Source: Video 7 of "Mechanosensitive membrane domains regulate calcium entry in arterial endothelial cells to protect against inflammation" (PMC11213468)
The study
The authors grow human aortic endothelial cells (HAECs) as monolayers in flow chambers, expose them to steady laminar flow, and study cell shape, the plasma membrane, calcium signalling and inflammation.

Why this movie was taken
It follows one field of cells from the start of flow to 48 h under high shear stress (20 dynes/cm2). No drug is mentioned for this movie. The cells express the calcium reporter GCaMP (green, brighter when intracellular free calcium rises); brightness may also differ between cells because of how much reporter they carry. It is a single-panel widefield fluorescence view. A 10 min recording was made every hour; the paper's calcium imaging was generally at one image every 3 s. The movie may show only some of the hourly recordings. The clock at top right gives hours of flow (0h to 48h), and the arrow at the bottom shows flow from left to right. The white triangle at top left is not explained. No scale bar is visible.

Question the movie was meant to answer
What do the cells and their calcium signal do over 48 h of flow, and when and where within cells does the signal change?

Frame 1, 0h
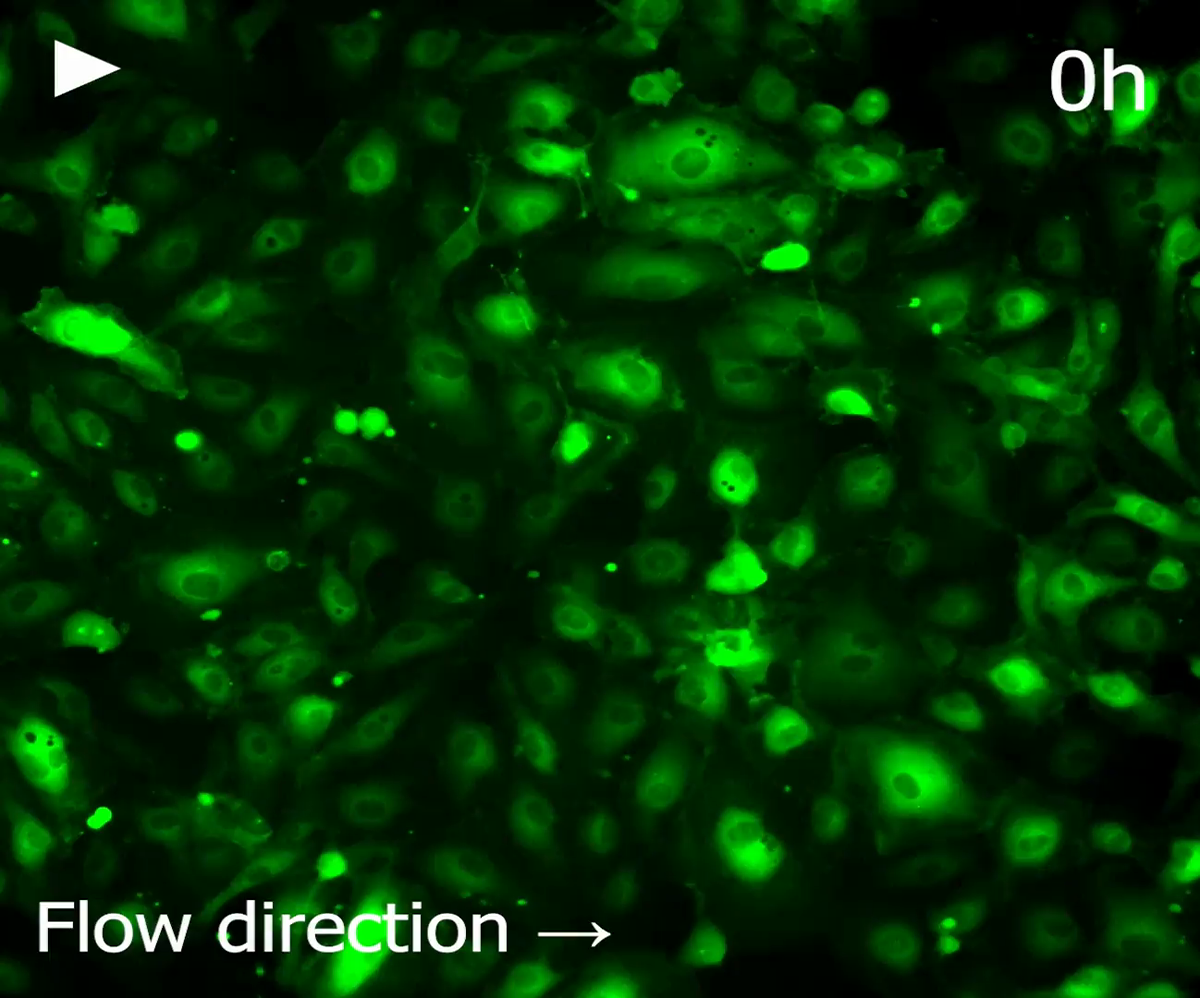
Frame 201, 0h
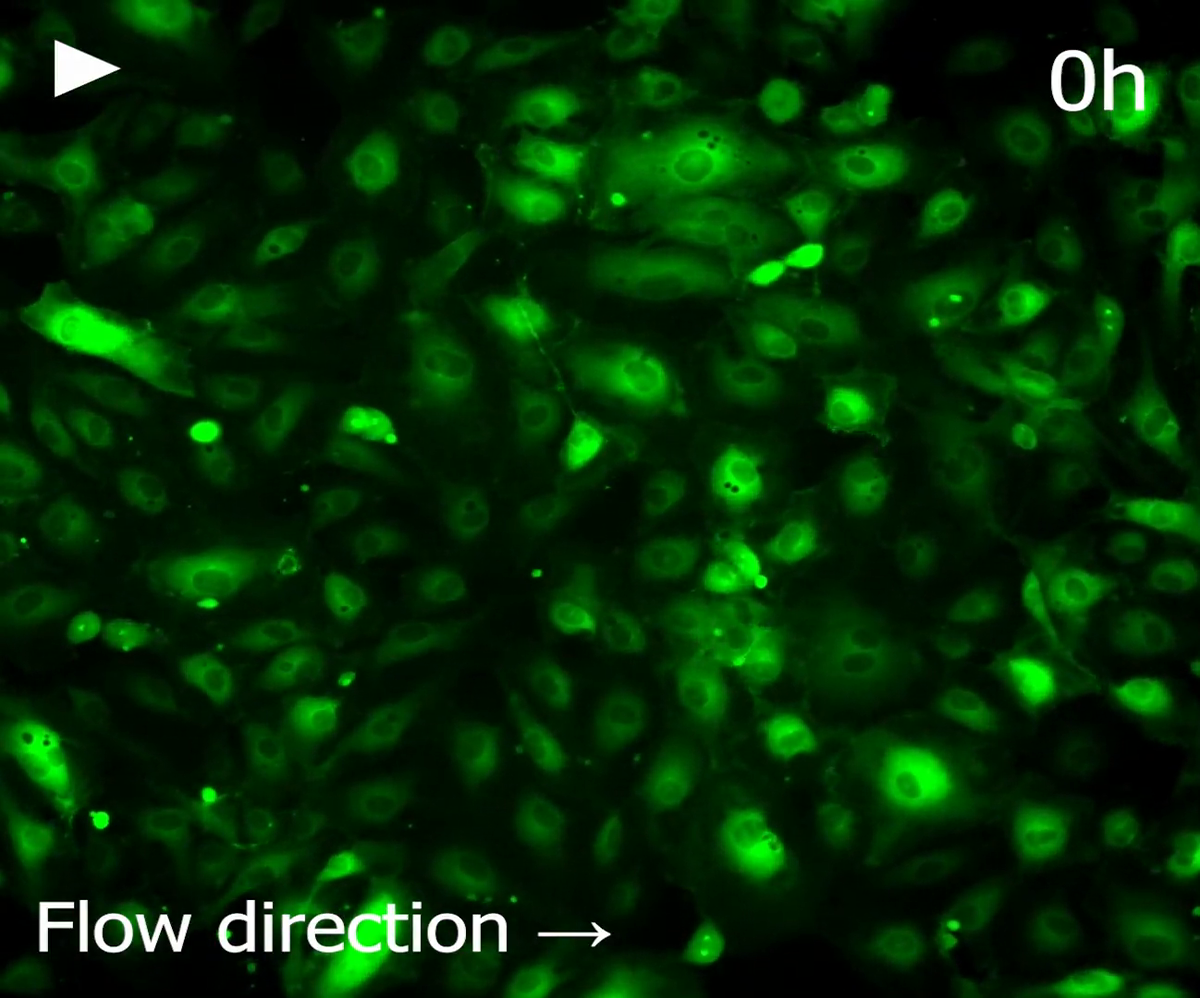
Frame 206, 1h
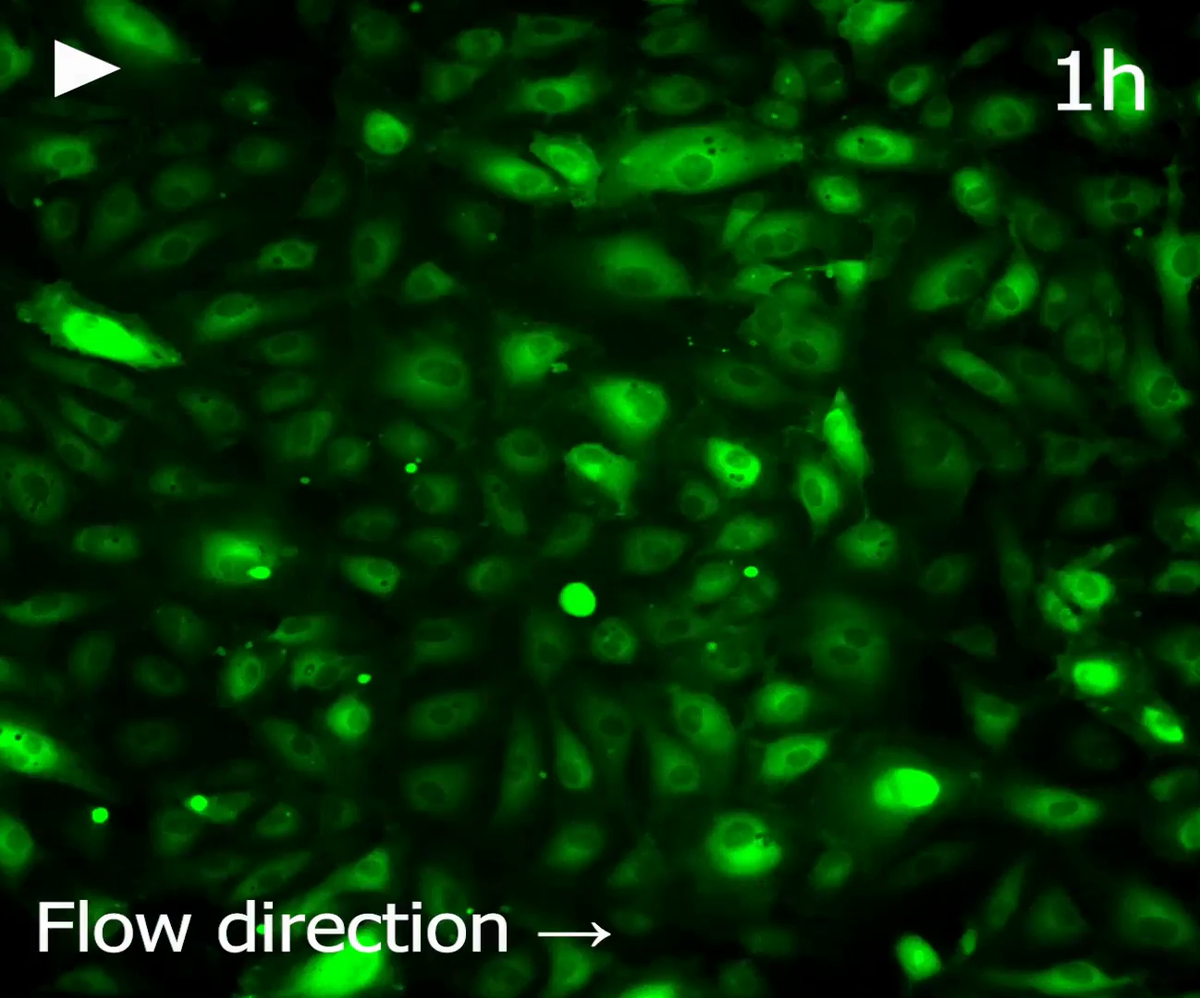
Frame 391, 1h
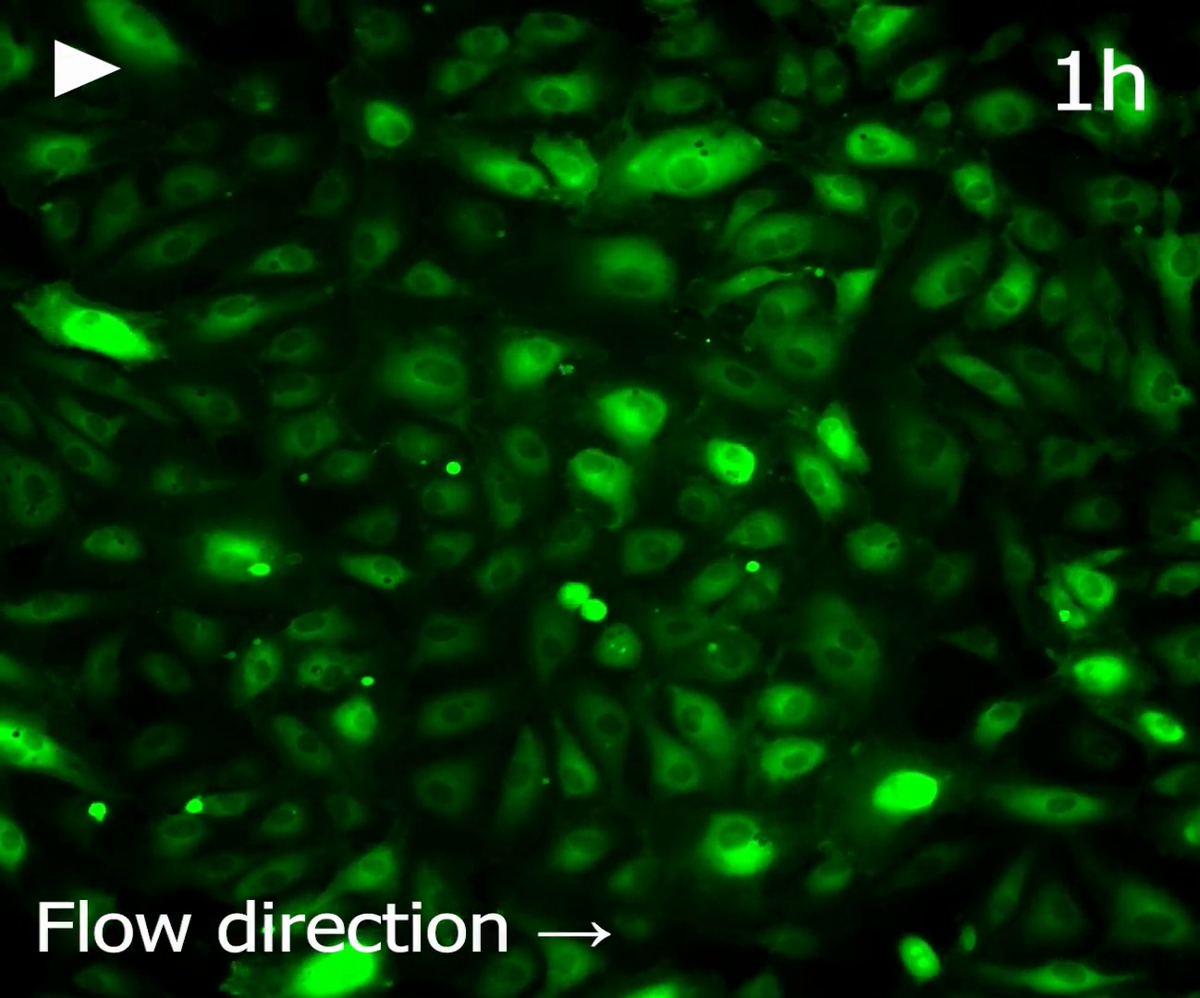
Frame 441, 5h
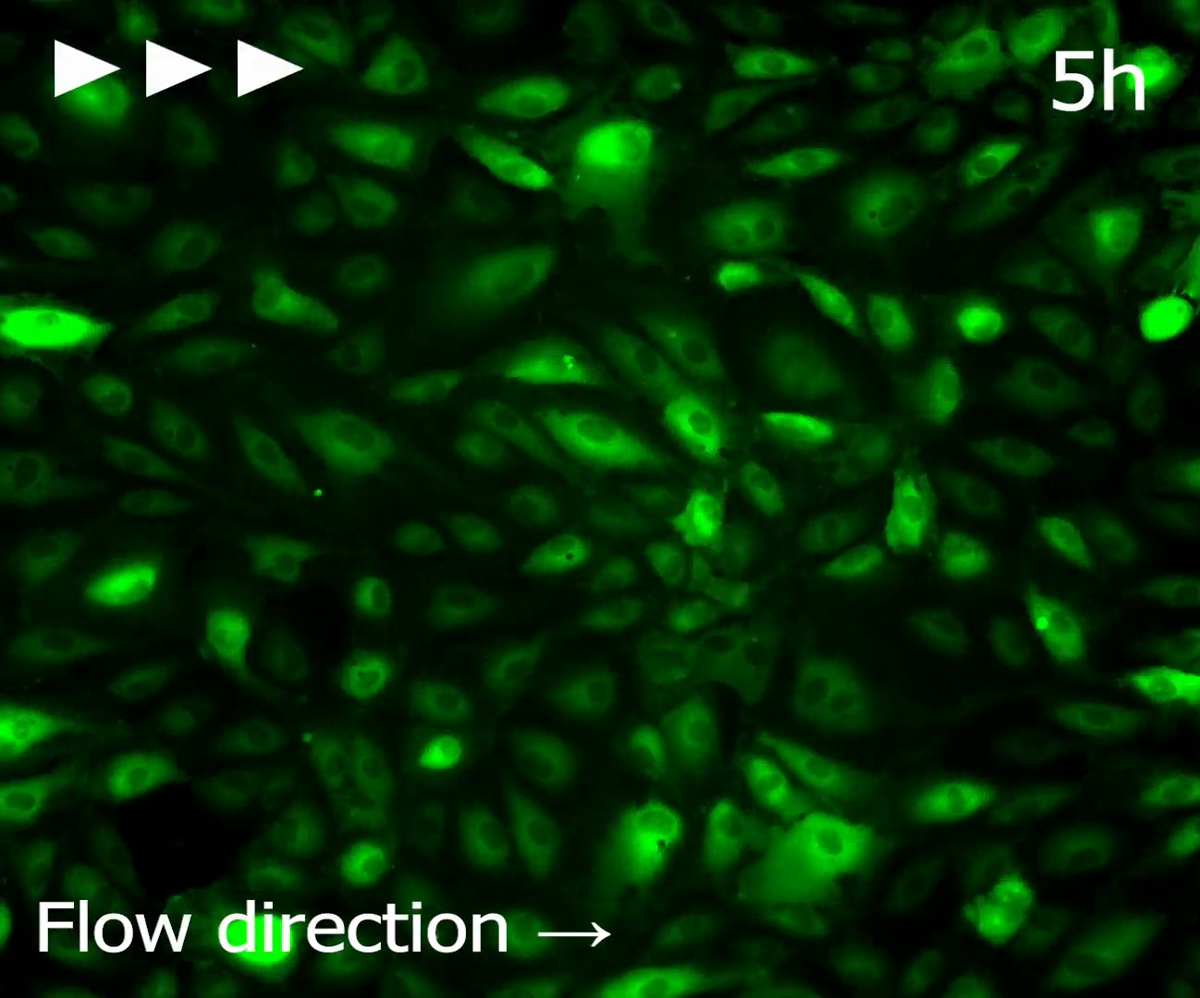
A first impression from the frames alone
Whole-cell transients may belong to poorly aligned cells and tip-restricted flashes to aligned cells. Seen: the clearest whole-cell transients occur before alignment (0h, 1h, 6h) or, at 48h, in an oblique cell of a crowded, incompletely aligned cluster, while streamwise cells at 24-48h flash mainly at ends. Inference: elongation may confine calcium, or lower ER excitability so that a local trigger no longer spreads. This would be a change in signal mode as well as frequency. Few events support it.

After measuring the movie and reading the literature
Rare whole-cell calcium flashes, no proven shape rule
In artery-lining cells under flow, seven calcium flashes clearly filled a cell, six of them in cells that were not very elongated, but most came early when nearly all cells are short, so the movie does not show that poor alignment makes flashes fill a cell.

The tests this claim most needs failed or could not be run. Whole-cell flashes were not a larger share early than late in this movie: 2 of 61 detected sites at 0-1h, 1 of 31 at 46-48h. The fraction of cell recruited was not significantly related to aspect ratio or angle, on unreliable segmentation. Middle hours, full frame rate and reporter-matched cells were not tested.

What is seen is narrower. All four named whole-cell flashes are real: at 0h and 1h beside a very bright cell, at 6h in an oval cell, and at 48h in the lower cluster. The 1h flash travels from the upstream to the downstream part of its cell. Drift and splices do not explain them. The second 48 h series adds three, at 0, 1 and 21h. Of these seven, six filled short or moderately long cells (aspect ratio below 3), but five came by 6h, when most cells are short anyway, and the 48h host was average in shape for its hour. Four of seven lay within 25 degrees of flow. The 1h wave crossed a long cell, aspect ratio about 4.8.

The other half of the rule is also loose. Small patches occur in or beside unaligned cells at 0h, and a tip flashed in a streamwise cell at 1h. Late event centres were downstream of the host centre in 22 of 55 and upstream in 15, so my measure does not show tip restriction. One 46h streak may fill a thin cell. In an aligned high-flow movie the eight largest events, from about four sites, were patches; the low-flow and gradient movies could not decide.

The source paper already says that location was sporadic as a cell changed shape and localized above aspect ratio 4. Its Supplemental Figure 3E shows activity filling much of a short cell at 3h and a whole neighbour at 25h, but tips at 21 and 48h. Its metric divides sectors by the whole cell, which I infer would hide whole-cell flashes. What remains new is a count of seven and one wave in a long cell.

My reading: aligned cells gain confined activity, and rare whole-cell flashes occur in both early and late recordings for unknown reasons. Spreading by stored calcium is known elsewhere (PMC6692577) but is untested here; onset, injury and flow adaptation all remain open.

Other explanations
1. Flow adaptation suppresses a spreading whole-cell mode: about 17%. For: 5 of 7 events at 0-6h. Against: 2 of 61 versus 1 of 31 sites; late whole-cell events persist; middle hours not counted.

2. Onset, ATP, debris or injury response: about 16%. For: debris abundant at 0-1h; 0h and 1h cells lie beside a very bright cell. Against: isolated events at 21h and 48h. Not tested.

3. Sampling, saturation, reporter level and unseen thin ends: about 10%. For: 12 s between kept frames, single-frame events, 48h saturation. Against: the 1h event visibly travels. A whole-cell event may start at a tip; cannot be excluded.

4. Elongation itself confines calcium: about 7%. For: 6 of 7 hosts AR<3; rho -0.26. Against: 1h cell AR about 4.8; p 0.058 on poor segmentation; 48h host has the median AR; early hosts are short by default.

5. Drift, codec or splice artefact for the named events: <1%.

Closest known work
PMC11213468 (source; opened in passages plus Fig 3 and Suppl Fig 3): nearest. Same: localized activity tied to AR, whole-cell fills drawn in 3E. Left as new: only a small count of whole-cell transients, 7 in two series, and one wave through a long cell at 1h.

PMC6692577 (opened, passages): in intact arteries TRPV4 agonist gives local signals, then global rise and IP3-receptor-dependent waves. Same local-to-global distinction; differs in agonist and tissue, no alignment time course seen.

PMC5852506 (opened, passages): flow history (72 h) changes ATP-evoked calcium via P2X7; no subcellular spread in passages read.

PMC7139994, PMC6297820: search openings only, not opened. Reports of flow-evoked waves from caveolar edges: memory only, not found.

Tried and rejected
Tests the claim needs: (1) recruited fraction against AR and angle in outlined cells: tried automatically, not significant and unreliable. (2) Whole-cell share early versus late: 2 of 61 versus 1 of 31, against. (3) Downstream location: 22 versus 15 of 55 late, weak, same poor segmentation. (4) Full-rate onset, and systematic counts at 2-23h and 26-45h: not run; the short-clip detector was swamped by a cross-fade. (5) Matching for reporter level and neighbour density: not run. (6) Store, ATP or uncaging tests: not possible from movies. No calls remain.

Withdrawn from the first draft: 'flashes fade as cells align', '26 local sites' in Movie 5 (4 viewed), 'nearly all local' in Movie 6 (6 viewed), and 3 of 4 movies agreeing. Max dF/F maps at 0-1h are dominated by drift and debris.

